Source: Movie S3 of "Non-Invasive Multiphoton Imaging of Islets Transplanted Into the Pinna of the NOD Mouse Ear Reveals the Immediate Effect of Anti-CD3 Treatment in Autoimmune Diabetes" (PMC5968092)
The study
The authors graft islets into a pocket in the skin of the mouse ear and image them through the skin in living, anaesthetised mice, to follow immune cells infiltrating islets in autoimmune diabetes and to test the effect of anti-CD3 antibody.

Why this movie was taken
It belongs to the part that sets up imaging of immune infiltration; no antibody treatment is mentioned for it. NOD-scid islets were grafted into a NOD-hCD2-GFP recipient. Green: T cells (GFP). White/grey: blood vessels (i.v. Q-dots). Blue: collagen (second harmonic signal). Red: dead cells that have taken up Sytox dye, injected into the pinna 10 min before imaging. In a related movie the authors identify round holes in the collagen as hair follicles. Single panel; printed clock 0 to 24 min 32 s, 25 frames, about 61 s apart; scale bar 100 µm. The day after grafting is not stated for this movie.

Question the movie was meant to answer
Can T cells and dead cells be followed together in the grafted pinna of a live mouse, and where are they and how do they behave over time?

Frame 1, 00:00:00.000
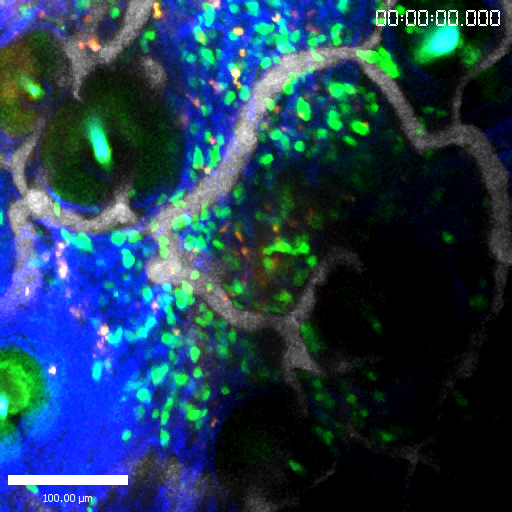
This is a living, transplanted patch of ear skin in which the host's T cells patrol a dermal collagen bed supplied by perfused vessels. The donor islets come from scid mice, which lack mature lymphocytes, so the GFP-positive cells should be the recipient's own. In NOD mice, some T cells recognise beta-cell antigens. They leave the blood, usually through small venules, crawl through the matrix and search for targets. The movie tests whether that search and cell death can be followed together.

At the start, T cells have already infiltrated heavily. They crowd both sides of the branching vessel and the collagen beside it, but are sparse in the denser collagen near the lower follicle. Rounded and elongated bodies are mixed, which suggests that some are crawling, though one frame cannot show motility. Q-dots outline continuous vessels without obvious gross leakage. Sytox marks small, scattered dead cells or fragments, some in short rows and several close to T cells. Their identity is unknown: they could be islet, immune or skin cells, and proximity does not show killing. The islet itself is unlabelled, so its border is uncertain; the weak signal on the far side may reflect depth as well as little collagen. The glowing hair shafts and follicles are probably autofluorescent, not T cells.

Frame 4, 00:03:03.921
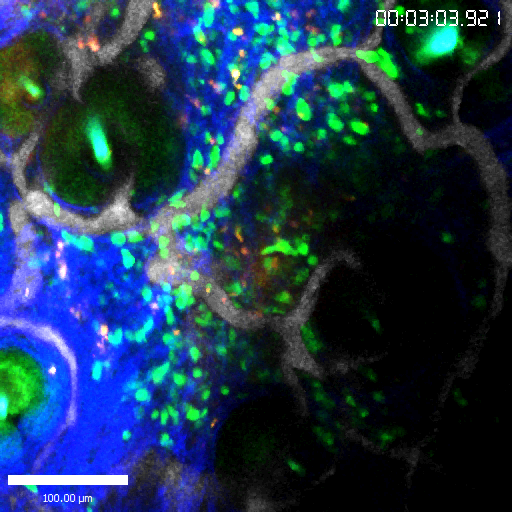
A small vessel curving around the lower follicle has probably just begun to carry plasma. Q-dots filled its arc within the last minute, over more than 100 µm, while neighbouring cells and collagen stayed sharp and in place, so a focus shift is unlikely. Skin capillaries are known to open and close as upstream arterioles relax and constrict; that, or clearance of a temporary blockage, would fit. The signal stays in a narrow line, which argues against leakage, and new vessel growth would be far too slow. The Q-dots therefore mapped only the vessels being perfused, not the whole network.

Most T cells reshape slightly but shift by less than about a cell diameter in three minutes, including those along the central vessel. Freely crawling T cells elsewhere often cover 15–30 µm in that time, so many here seem arrested or confined, perhaps by antigen contact, adhesion or crowding. The Sytox-positive bodies also stay in place, with no clear new death.

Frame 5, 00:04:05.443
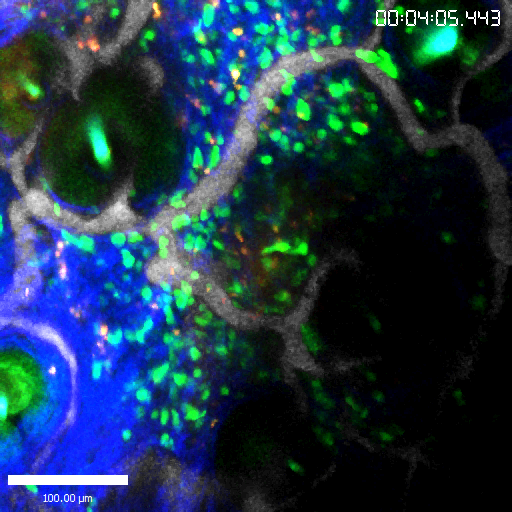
The infiltrate remains largely settled: most T cells hold position for another minute while changing outline slightly. In the poorly collagenous, Sytox-speckled area beside the central vessel, a GFP-bright body nearly 40 µm long, probably two abutting T cells rather than one, straightens from an arch without leaving its place. That fits live cells probing or squeezing between neighbours, with cortical actin probably still remodelling, rather than dragging themselves forward. Whether antigen, adhesion or tight packing holds these cells cannot be told here.

Sytox-positive bodies keep their arrangement, including the group touching a T cell near the lower follicle. Neither cell separates, and no neighbour clearly becomes dye-positive, so this lasting proximity still shows no killing.

The vessel arc around that follicle stays filled, so its perfusion is more than a momentary surge. On the far side, vessels and some T cells dim together, which suggests a slight depth shift rather than falling blood flow.

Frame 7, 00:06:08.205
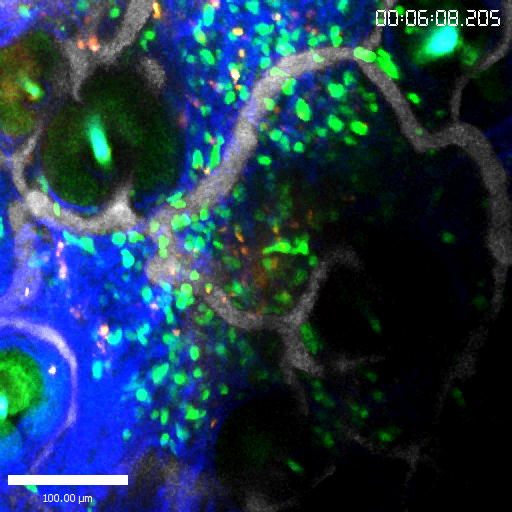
The infiltrate stays mostly settled, but a few T cells touching the vessels are changing contacts and creeping. On the central vessel's bend, one T cell pulls clear of its neighbour, stretches along the wall and shifts about 6 µm over two minutes. Farther along, at the branch, two abutting T cells draw apart as one shortens. Across that branch, another T cell shifts about 8 µm. Such slow, local movement suggests actin-driven crawling with brief adhesions, rather than cells carried by blood. This projected view cannot tell whether the T cells lie inside the vessel, in its wall or just outside, so it does not show entry into tissue.

Away from the vessels, most T cells and Sytox-positive bodies keep their positions, with no clear new death. In the Sytox-speckled area, the long paired body keeps its two thick lobes. Just beneath it, a smaller T cell lies pressed against a Sytox-positive body; it has held that contact since the start and remains GFP-bright. This could be inspection of a dead cell or simple crowding. The follicle's vessel arc remains filled.

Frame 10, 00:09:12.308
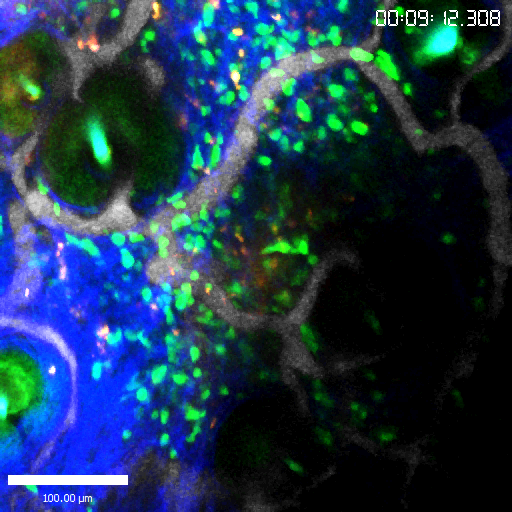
The infiltrate is still mostly held in place, but a few T cells remain motile. The one seen earlier across the branch from the central vessel has crept about 9 µm towards the vessel wall over three minutes, some 3 µm/min. That is slow next to the 5–10 µm/min often seen in freely searching T cells, and fits crawling through tight tissue or repeated brief adhesion. It is approaching the vessel from beside it, so its path gives no evidence of exit from blood.

Elsewhere T cells mainly change shape. Just below the central vessel, a rounded group rearranges into elongated bodies and stays that way, while a T cell alongside the large follicle becomes wedge-shaped without moving on. Probably actin-driven probing continues while adhesion, crowding or antigen contact limits travel.

The left lobe of the paired body tapers while the right keeps its shape, which favours two touching cells. Sytox-positive bodies largely keep their pattern, with no convincing conversion of a T cell, and the follicle's vessel arc stays perfused.

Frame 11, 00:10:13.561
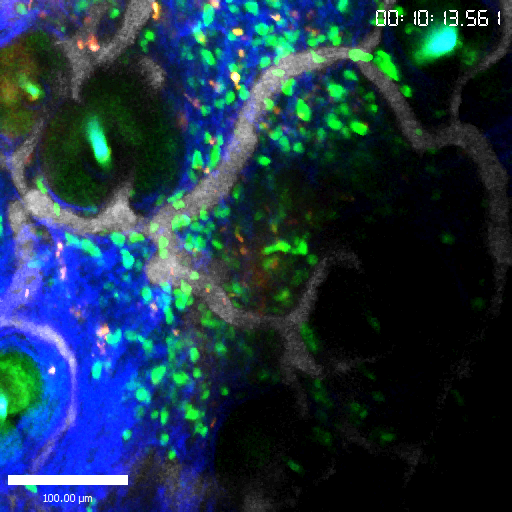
The infiltrate keeps its mix of mostly anchored T cells and a few mobile ones. At its lower edge, where collagen thins, a T cell that was stretched and bent contracts into a compact, ragged body about 7 µm nearer the tissue without visible collagen, while its neighbour withdraws a side extension and rounds up. This T cell had already been creeping some 4–5 µm per minute since about 6:08, so the faster step belongs to a sustained crawl rather than a single lurch. The contraction fits myosin-driven retraction of the rear after the front gains a hold.

The wedge-shaped T cell beside the large follicle has become oval in place, so its earlier shape was probably transient probing. In the paired body, the left lobe arches while the two lobes stay joined, and the smaller T cell beneath still lies against its Sytox-positive body.

The T cell touching Sytox-positive debris near the lower follicle keeps both its contact and its notched outline, and remains GFP-bright without taking up dye. That could be a stable adhesion or simple crowding; no killing is seen. The follicle's vessel arc stays perfused.

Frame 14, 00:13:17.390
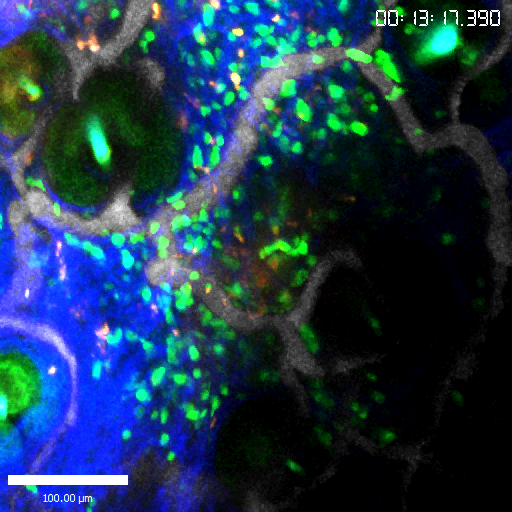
Directed crawling now stands out at the lower edge of the infiltrate. The T cell that had pulled itself compact turns and travels along this edge towards the central vessel, covering about 25 µm in three minutes, with longer steps in the last two. At roughly 8 µm/min it moves like a searching T cell, so the tissue there is passable and local adhesion or contacts may be what hold the others. It passes a Sytox-positive fragment without stopping.

A T cell also lets go of a dead body. In the Sytox-speckled area, the small T cell that had lain against a Sytox-positive body since the start slides across it and, by 13:17, lies mostly on its other side, under the left lobe of the paired body. The dead body stays put. A contact of some ten minutes that ends this way fits inspection or chance crowding; nothing shows that this T cell had killed its neighbour.

The T cell creeping towards the vessel branch now overlaps the vessel and is ragged, having moved another 10 µm. It may be probing the wall, but entry into the vessel cannot be judged. Far-side vessels brighten together, probably a depth shift, so newly visible cells or Sytox spots, including a small one over the central vessel, are not clear arrivals or deaths.

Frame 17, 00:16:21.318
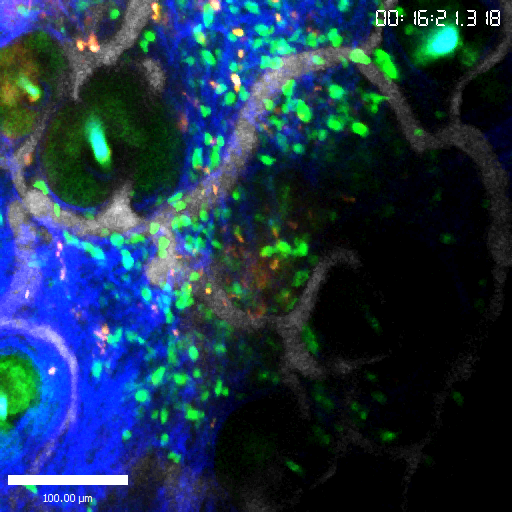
Contact between T cells now coincides with a stop. The crawler at the lower edge of the infiltrate advanced about 11 µm in two minutes until it met a neighbour, then barely moved over the last minute, though both cells still changed outline. T cells can pause through adhesion, obstruction or antigen seen nearby; a one-minute stop cannot separate these.

At the vessel branch, the ragged T cell is leaving the vessel outline on the crowded infiltrate side. Its body has shifted roughly 15 µm, with a pointed end still reaching the wall, as expected when a crawling cell's rear detaches last. It had approached from beside the vessel, so it probably passed over or under it; exit from blood is not shown.

The left lobe of the paired body bunches into lumps, probably because the T cell that left the Sytox-positive body now overlaps its underside; that dead body stays behind. Over the central vessel near its branch, two small Sytox-positive bodies absent at the start have grown steadily brighter in place. Collagen over this stretch is also becoming clearer as the Q-dot signal fades, so a slow depth drift may be revealing them, but fresh dye uptake cannot be excluded. Most other T cells and Sytox-positive bodies hold position.

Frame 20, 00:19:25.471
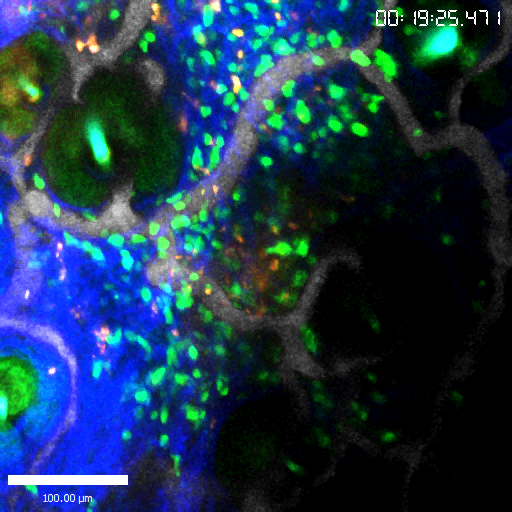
The T cell that crossed the vessel branch has stopped just beyond it. Over three minutes its body moves only about a micrometre among its neighbours, and although its pointed end shortens by a few micrometres, the tip still lies at the vessel's edge. Its rear therefore seems still held there, probably by adhesion to the wall or the matrix around it.

The crawler at the infiltrate's lower edge also remains stopped. It still abuts the neighbour it met, both outlines recognisable, so this contact has lasted about four minutes. That is longer than a glancing touch, but whether adhesion, antigen or an obstacle holds it is unknown.

Elsewhere cells remodel. In the paired body, the left end thins into a tail and draws in, while a dimmer seam deepens between the lobes, which favours two abutting T cells. At the infiltrate's lowest tip, another T cell stretches to nearly 20 µm, pointing away from the crowd, and its centre advances about 5 µm in three minutes, the start of a slow crawl.

Most T cells and Sytox-positive bodies stay in place. Those over the central vessel persist, but none can be traced to a particular T cell taking up dye. The follicle's vessel arc remains perfused.

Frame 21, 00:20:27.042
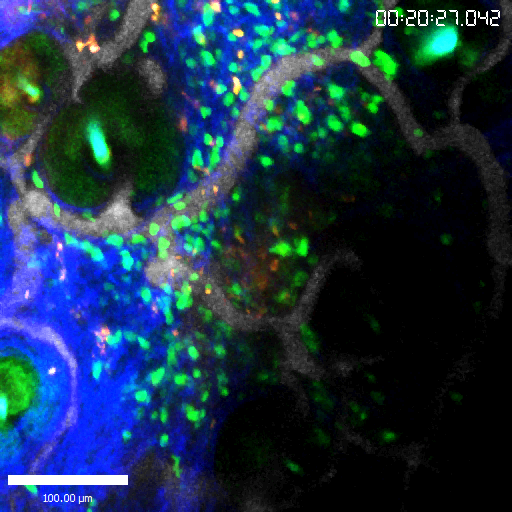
The infiltrate has mostly settled again, with T cells reshaping in place, but two slow movements continue. At its lower edge, the crawler that stopped against a neighbour begins to draw away: its brighter part shifts about 4 µm towards the central vessel and dims, perhaps as it moves in depth. If so, its pause was a temporary hold of about five minutes. At the lowest tip, the stretched T cell stays extended while its centre creeps about 2 µm farther from the crowd.

Near the lower follicle, another T cell draws in a side extension and becomes a narrow body in place, while one beside the large follicle lengthens slightly along its edge. Cortical actin and myosin are probably still active in these cells, with adhesion, contacts or crowding limiting travel.

The T cells overlapping the central vessel also keep their places. Freely flowing cells would be gone within a second or so, so these are adherent or outside the lumen.

Beside the large follicle, T cells flanking Sytox-positive fragments remain GFP-bright, and neither partner moves off. This is durable proximity, with no killing seen. Far-side vessels dim together, so fainter cells there need not have left.

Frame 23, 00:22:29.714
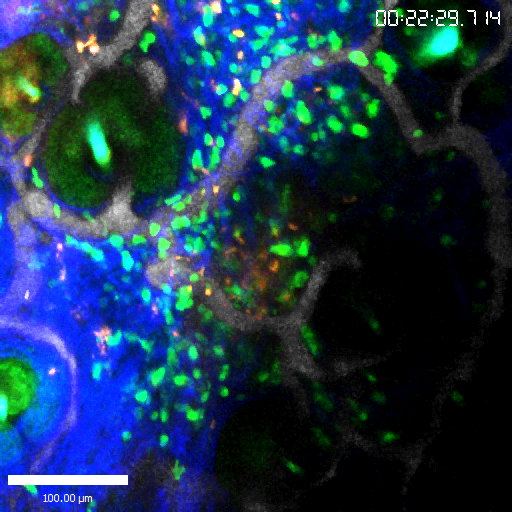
Most of the infiltrate stays anchored, but a few T cells break contacts. At the lower edge, the crawler is now clear of the neighbour it had stopped against: it lies about 11 µm beyond its 19:25 position, elongated towards the central vessel, while the neighbour rounds up where it was. That contact was therefore a pause, not a permanent arrest. Near the vessel branch, the ragged T cell finally withdraws its pointed end from the vessel's edge, by about 4 µm, and rounds up in place, as expected when a crawling cell's rear detaches. At the lowest tip, the stretched T cell pulls in its crowd-facing end and becomes compact and ragged, its centre about 4 µm farther from the crowd.

In the collagen on the follicle side of the central vessel's bend, an elongated, dumbbell-shaped body resolves into two oval T cells about 14 µm apart, centre to centre. Two abutting cells drawing apart fits best; division is possible in activated T cells, but no rounded cell preceded the split.

The Sytox-speckled area looks richer in dead bodies. Much of the latest jump goes with deep tissue brightening, so depth explains it, yet a slower rise has run through the movie. Slow drift, dye filling cells already dead, or new death could cause that. The paired body stays put.

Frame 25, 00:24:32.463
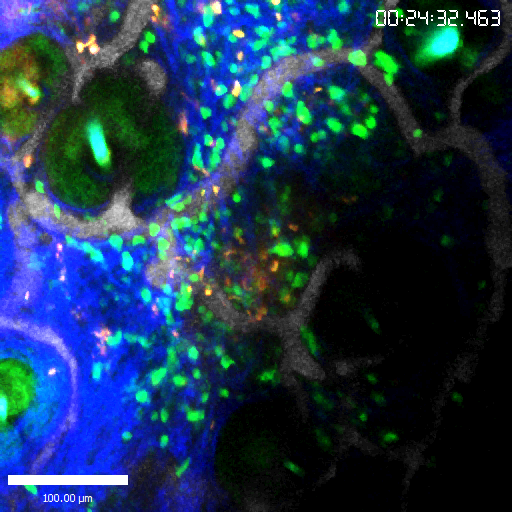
By the end, the infiltrate is still mostly anchored, with a minority of T cells crawling locally. The T cell that paused against a neighbour at the lower edge keeps going, shifting another 8 µm or so towards the central vessel and becoming ragged. Between the large follicle and its bordering vessel, an elongated T cell moves about 7 µm along the follicle edge over two minutes and ends up rounder, back near where it had been at 18:24: it patrols to and fro rather than leaving. Near the vessel branch, a body elongates, then resolves into two; abutting cells separating is likelier than division, with no rounded mitotic stage seen. At the lowest tip, the T cell stops advancing and re-extends obliquely, as if choosing a new direction.

The Sytox-speckled area dims briefly, then shows its strongest dye signal of the movie. The whole tissue slips slightly in this last minute, so part of the jump is probably a change of plane. In one T cell there, Sytox signal now lies over weakening GFP. That could be a dying T cell or a dead body at another depth, and it is the closest the movie comes to a conversion. Live and dead cells can thus be followed together for 24 minutes, but their lasting proximity demonstrates neither killing nor, with the islet unlabelled, beta-cell loss.

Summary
In this grafted ear skin, the recipient's T cells have already infiltrated the dermis around the vessels and are mostly held locally. At 0:00 they crowd both sides of the central vessel and are sparse in the dense collagen near the lower follicle. Of 95 GFP-positive bodies followed for at least 20 frames, 95% stay within 8 µm of their start, a figure that favours slow cells because crawlers are harder to follow. In inflamed mouse ear, by contrast, 83% of transferred Th1 cells averaged over 2 µm/min (PMC7393769). Adhesion, antigen contact or crowding could limit travel here. A few T cells crawl. One beside the vessel branch covers about 35 µm between 6:08 and 19:25, passing over or under the vessel, and withdraws its trailing end by 22:30. Another covers about 25 µm along the lower edge between 10:13 and 13:17, stops against a neighbour from about 15:20 to 19:25, then parts from it and crawls on. A third slides off a Sytox-positive body between 10:13 and 13:17. Most Sytox-positive bodies keep their places, but new ones appear gradually over the central vessel from 9:12 and in the poorly collagenous area beside it, while others fade. A vessel loop around the lower follicle fills with Q-dots shortly before 3:04 and stays filled. Entry into or exit from blood was not shown.

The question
The movie answers clearly that GFP-positive T cells and Sytox-positive bodies can be followed together: individual cells of both kinds are recognisable from 0:00 to 24:32. It answers their location clearly relative to vessels, collagen and follicles, but not relative to the islet, which is unlabelled. It answers behaviour partly: crawling, pausing and resumption are shown at 13:17, 16:21 and 22:30 against a mostly anchored background. It shows no killing. T cells beside dead bodies usually stay GFP-bright, and one detaches. One T cell in the speckled area gains overlapping Sytox signal as its GFP weakens by 24:32, but overlap in depth could explain it. Depth shifts, one-minute sampling and unknown identity of the dead cells limit the rest.

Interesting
1. Several T cells overlap the central vessel throughout (0:00 to 24:32), so they are not freely flowing. In NOD islets, T cells arrest inside vessels close to perivascular CD11c-positive cells (PMC6365440); these could do the same or lie outside the wall. I am confident they persist, unsure why. Three-dimensional imaging with labelled endothelium and CD11c-positive cells, then integrin blockade, would test this.

2. Sytox signal in the speckled area rises slowly by more than half, beyond fluctuations that track depth, and bodies over the vessel grow from nothing between 9:12 and 16:21. Across the field, about as many bodies fade (11) as appear (11), and collagen over the vessel becomes clearer, so slow depth drift is the leading explanation. Dye still filling dead cells or new death remains possible. My confidence in new death is low. Full-depth stacks, with labelled beta cells and a caspase reporter, and grafts in T-cell-deficient hosts, would separate these.

3. The follicle's vessel loop fills abruptly (absent through 2:03, present by 3:04) and stays filled for 21 minutes. Ear arterioles of conscious mice commonly show rhythmic or irregular contractions (PMC4188025), but a single lasting switch fits sustained relaxation or a cleared blockage better than a rhythm. Intermittent flow might affect T-cell delivery. I am fairly sure perfusion changed, unsure of the cause or consequence. Fast line scans of red cells with labelled arteriolar muscle, and ungrafted ears for comparison, would test it.

